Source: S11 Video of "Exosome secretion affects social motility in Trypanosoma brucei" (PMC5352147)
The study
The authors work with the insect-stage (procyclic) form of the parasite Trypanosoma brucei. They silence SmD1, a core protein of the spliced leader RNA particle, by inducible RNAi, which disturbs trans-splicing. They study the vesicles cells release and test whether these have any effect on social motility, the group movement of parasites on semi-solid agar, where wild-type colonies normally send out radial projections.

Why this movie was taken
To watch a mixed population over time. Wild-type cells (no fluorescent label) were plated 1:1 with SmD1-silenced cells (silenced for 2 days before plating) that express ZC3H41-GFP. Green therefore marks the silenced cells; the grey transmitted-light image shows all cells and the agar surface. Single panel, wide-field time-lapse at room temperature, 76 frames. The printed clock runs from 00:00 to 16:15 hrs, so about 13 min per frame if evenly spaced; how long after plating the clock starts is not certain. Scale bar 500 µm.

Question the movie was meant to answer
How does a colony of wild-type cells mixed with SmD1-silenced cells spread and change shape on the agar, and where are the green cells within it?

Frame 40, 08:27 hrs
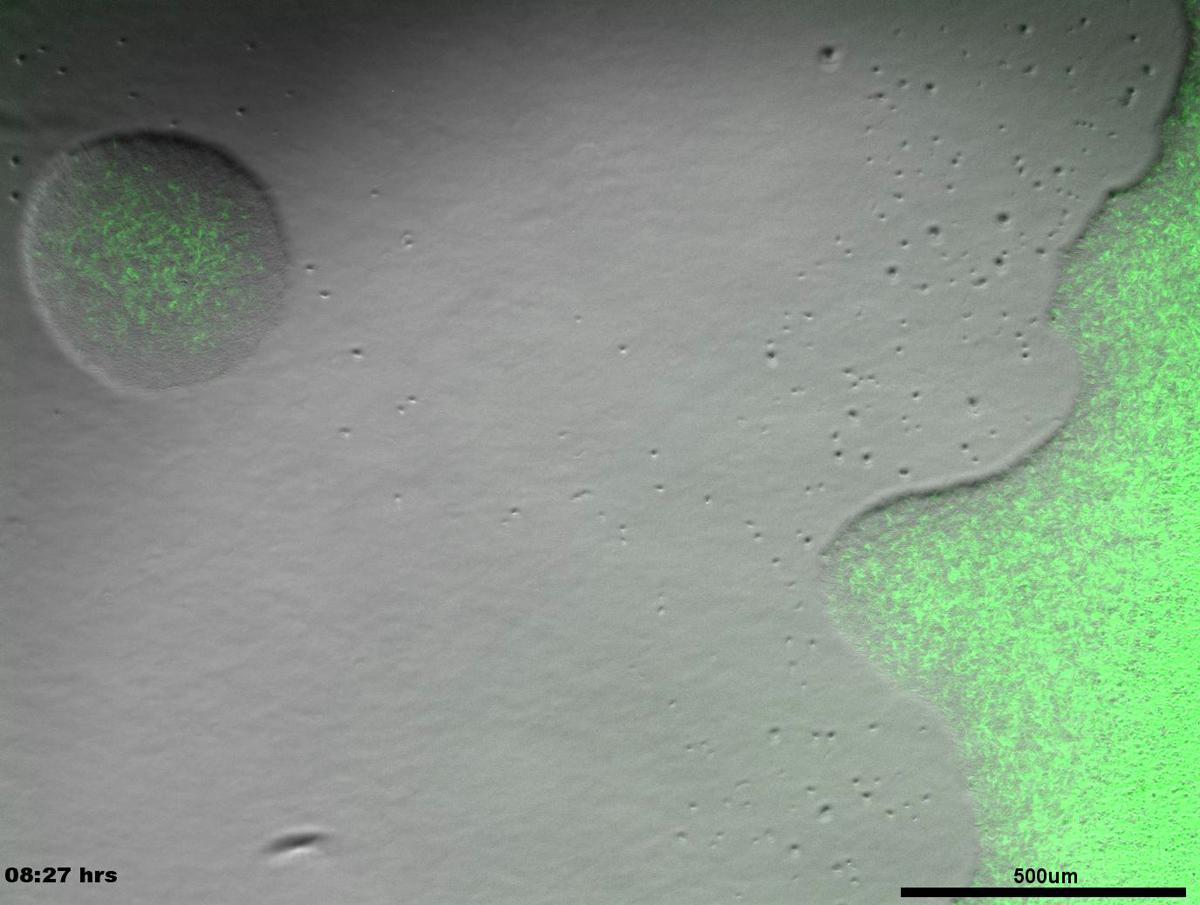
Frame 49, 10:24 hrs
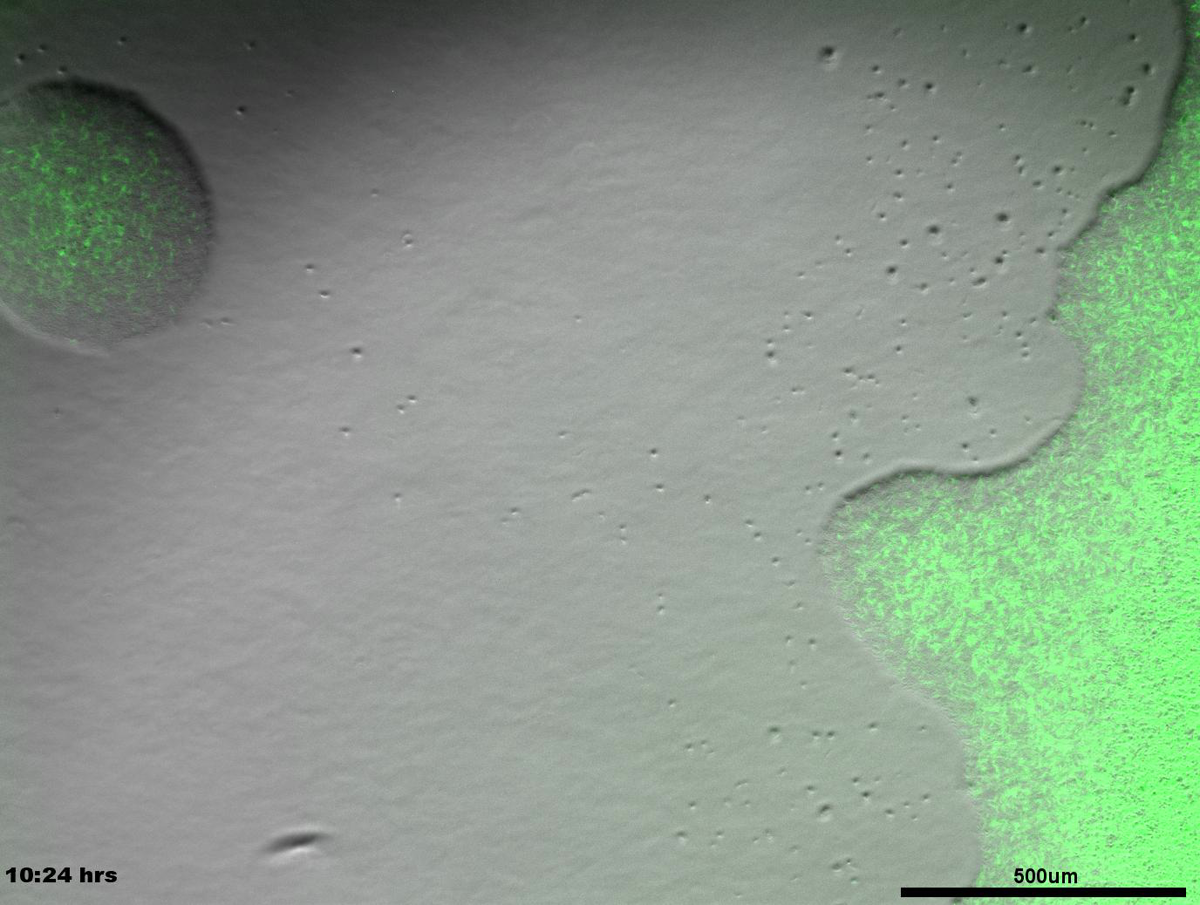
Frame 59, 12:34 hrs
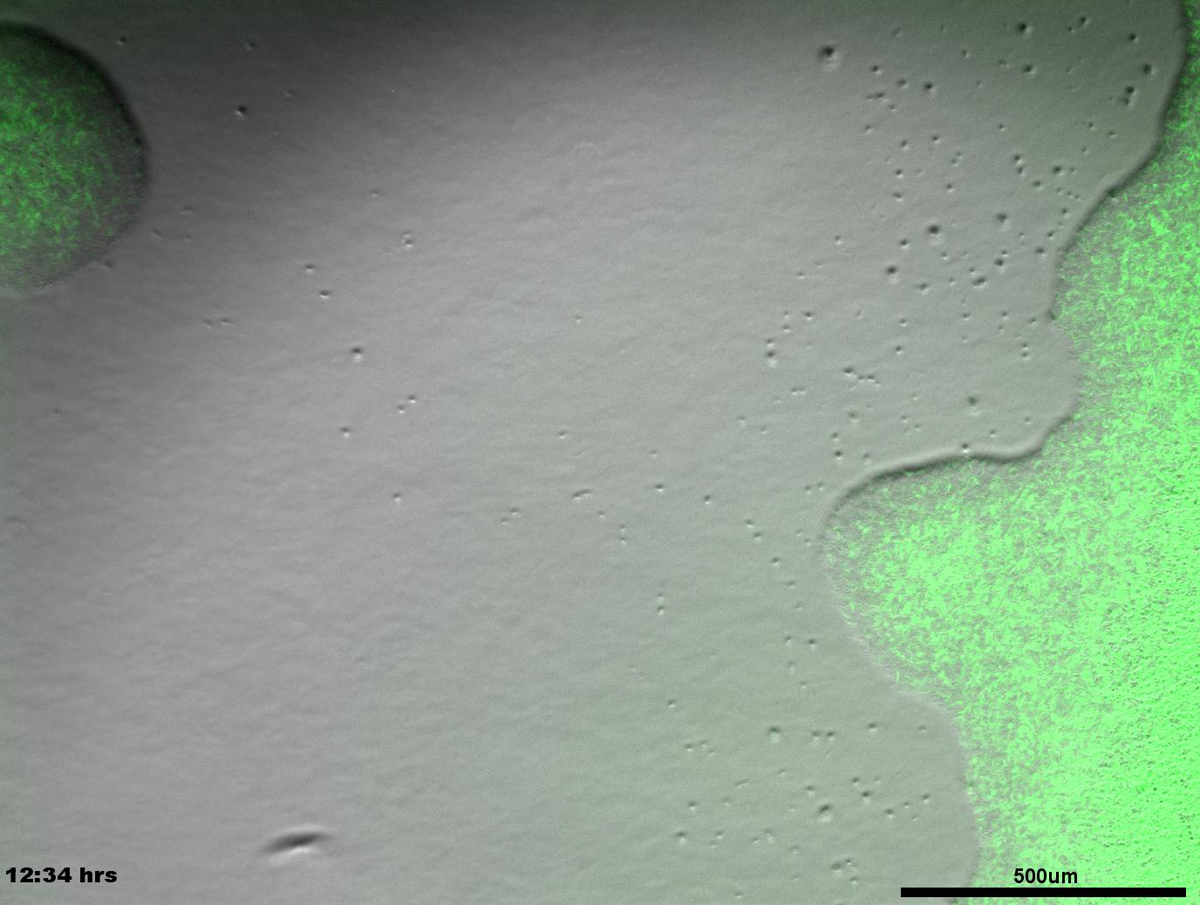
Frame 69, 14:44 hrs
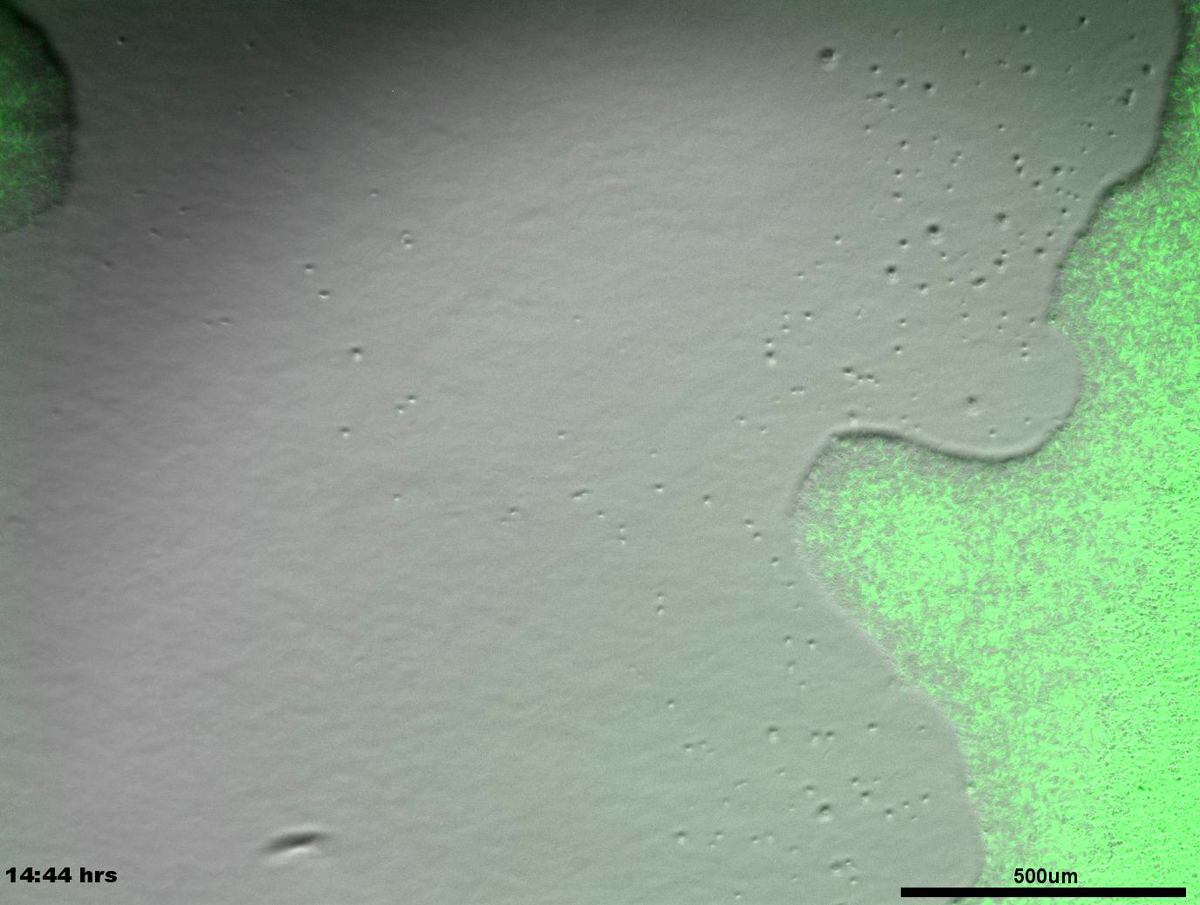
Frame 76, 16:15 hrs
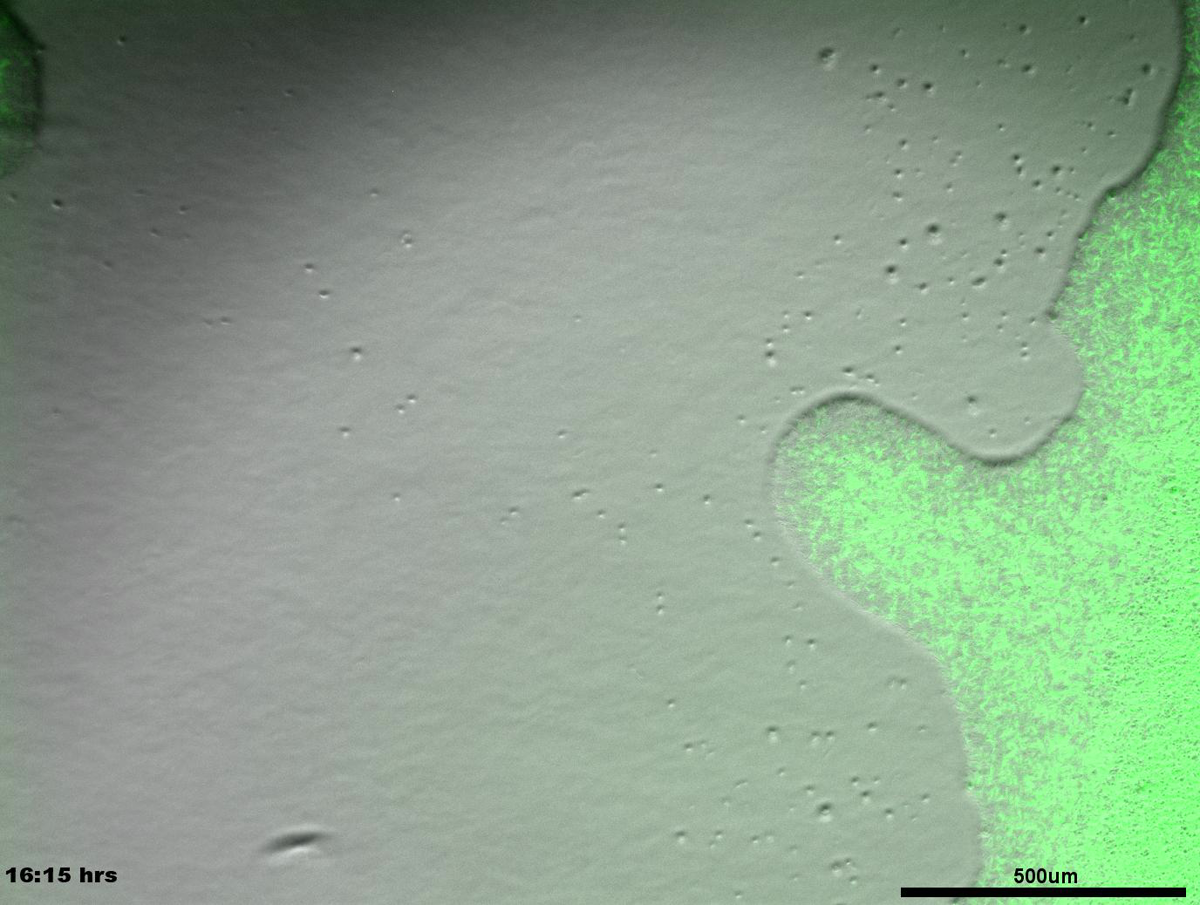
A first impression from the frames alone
Specks left by earlier withdrawal may guide the new advance, with the margin jumping to them and forming corners there. Seen: between frames 41 and 43 the flank jumps a few tens of µm into an angular corner. Its apex lies, within reading error, on a speck that had sat just ahead of the margin since frame 1. The corner is gone by frame 46. Small notches in the flank around frames 61-63 and the shoulder corner near frame 71 also lie close to speck positions recorded before the margin arrived. Known: a fluid film that touches a wettable or raised particle can be pulled onto it and pinned there. Inference: the notes treat specks as passive debris and explain corners by uneven cell pushing. Residue from an earlier retreat could instead be a physical memory that directs where the community re-expands. Specks are dense in the bay, so chance overlap is a real alternative.

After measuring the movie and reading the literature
A colony edge can catch on surface specks
In one movie of a mixed trypanosome colony creeping over agar, 5 of 7 sharp corners of the edge (four separate specks) sat on tiny specks that were there beforehand, and a wild-type colony shows a similar catch, which would fit a thin liquid film wetting particles, although that cause was not tested.

What is untested comes first: no measurement of film height, wettability or speck composition was possible, no chance test was run in the other movies, and no tool calls remain to add one.

The first reader's main event is real. In the mixed wild-type and SmD1-silenced colony, the upper flank creeps toward a stationary speck. Between frames 41 and 43 it covers about 37 µm there after almost standing still, and forms a sharp corner with its tip on the speck; the corner rounds off by frames 46-47. Neighbouring margin also advanced, by 12-26 µm, so this is a local peak on a broader push.

Because specks are dense, I tested chance with specks blanked from the trace. Five of seven strong corners, belonging to four specks, lie within 12 µm of a pre-mapped speck; the median distance is about 10 µm against 34 µm for shifted maps (p about 0.002, optimistic because frames of one event are not independent and thresholds were set after viewing). Against the claim, two of seven corners are off specks, a further corner outside the tested columns has none at its apex, and the test for an extra jump at contact is not significant (p=0.08-0.09; 3 of 8 contacts above 3 px). So corners at specks are supported in this movie; jumping to them is seen clearly once.

Wild-type colonies do something similar. In S5 a pointed tip goes onto a bright speck within one frame (56 to 57), and bulges form at two other contacts. My ray measure cannot size that jump, since its blind zone hides the last 12 px, and some bends in S5 have no visible bright speck. In S10 corners appear to hang on specks in retreat and in advance, by eye only. S4, S12 and S13 were not informative.

I infer that the fluid film around the cells wets and briefly pins on particles (about 70%). Uneven pushing with some overlap, or attraction to specks, is not excluded.

A memory of earlier withdrawal is weakly supported. S5 specks lie ahead of an advancing front with no retreat in view, and the S11 corner is brief while the late lobe grows elsewhere. Overrun specks were refound in 1 of 6 cases against 6 of 8 never covered, a hint of pick-up, not proof of deposition.

The source text passages and the figures I opened (11 and 12, plus S10 Fig) do not comment on this, and Fig 12Cb skips the event. Front pinning and surface-tension control are known in microbes from abstracts I did not open; the trypanosome paper I opened by keyword gave no match. It is a modest new case of a known kind, and a caution that margin corners may reflect the surface and not signalling.

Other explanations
1) Residue of withdrawal acting as a memory that directs re-expansion: about 10% as the main meaning. For: specks are visible in ground vacated by the neck; of overrun specks later bare, 1 of 6 were refound against 6 of 8 never covered. This is a small count with a crude mask; I ran no significance test, and one of the six is a borderline match at the 6 px cut-off. Against: S5 specks lie ahead of an advancing front with no retreat in view (history before the movie unknown), the S11 corner lasts about an hour, and the late lobe grows to the upper left. Specks show no green above background (G-R 6.55 vs 6.61), so they are not obviously GFP cells; unlabelled cells remain possible.
2) Uneven cell pushing alone, with some chance overlap: about 15%. It accounts for the corners without specks, the broad advance in frames 41-45 and the non-significant jump test, but less well for the apex positions.
3) Active attraction to specks: about 5%, not excluded by any test.
4) Tracer attracted to dark specks, drift or splice: not supported for the main event (blanking, registration, direct view), though the tracer does affect single jump values.

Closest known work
Nearest opened: PMC2813273 (Social Motility in African Trypanosomes, 2010), by keyword only. Same: T. brucei communities migrating on semisolid agarose and changing course in response to external signals. Differs: the words obstacle, debris, pinn, surface tension and scratch returned no relevant passage. What is left as new against it: margin corners sitting on particles.
The closer physical matches were seen as abstracts only, not opened: PMC6513619 (bacterial fronts pinned by surface heterogeneity), PMC4690605 (obstacles distort population fronts; phage), PMC4616241 (surface tension restricts B. subtilis swarms), PMC4532859 (stick-slip of drops on soft solids). PMC13489481 and PMC7987620 (trypanosome colony model; trypanosomes in thin fluid layers), also abstracts only, may discuss the liquid boundary further, so priority is not established.

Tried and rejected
Curvature of the first dark-band trace was too noisy, so I used an edge-gradient trace with a chord-protrusion measure. The automatic speck map picked up cell texture inside the colony, so only specks ahead of the frame-40 flank were kept. The excess-jump test was p=0.08-0.09 and is not claimed. The slow flank after frame 43 is not evidence of long pinning, because neighbouring columns slowed too. The overrun-speck count is too small to show deposition. The S5 ray distance is unreliable near the speck because of its blind zone. No query found a trypanosome report of margins catching on particles, but the search covered open abstracts only.

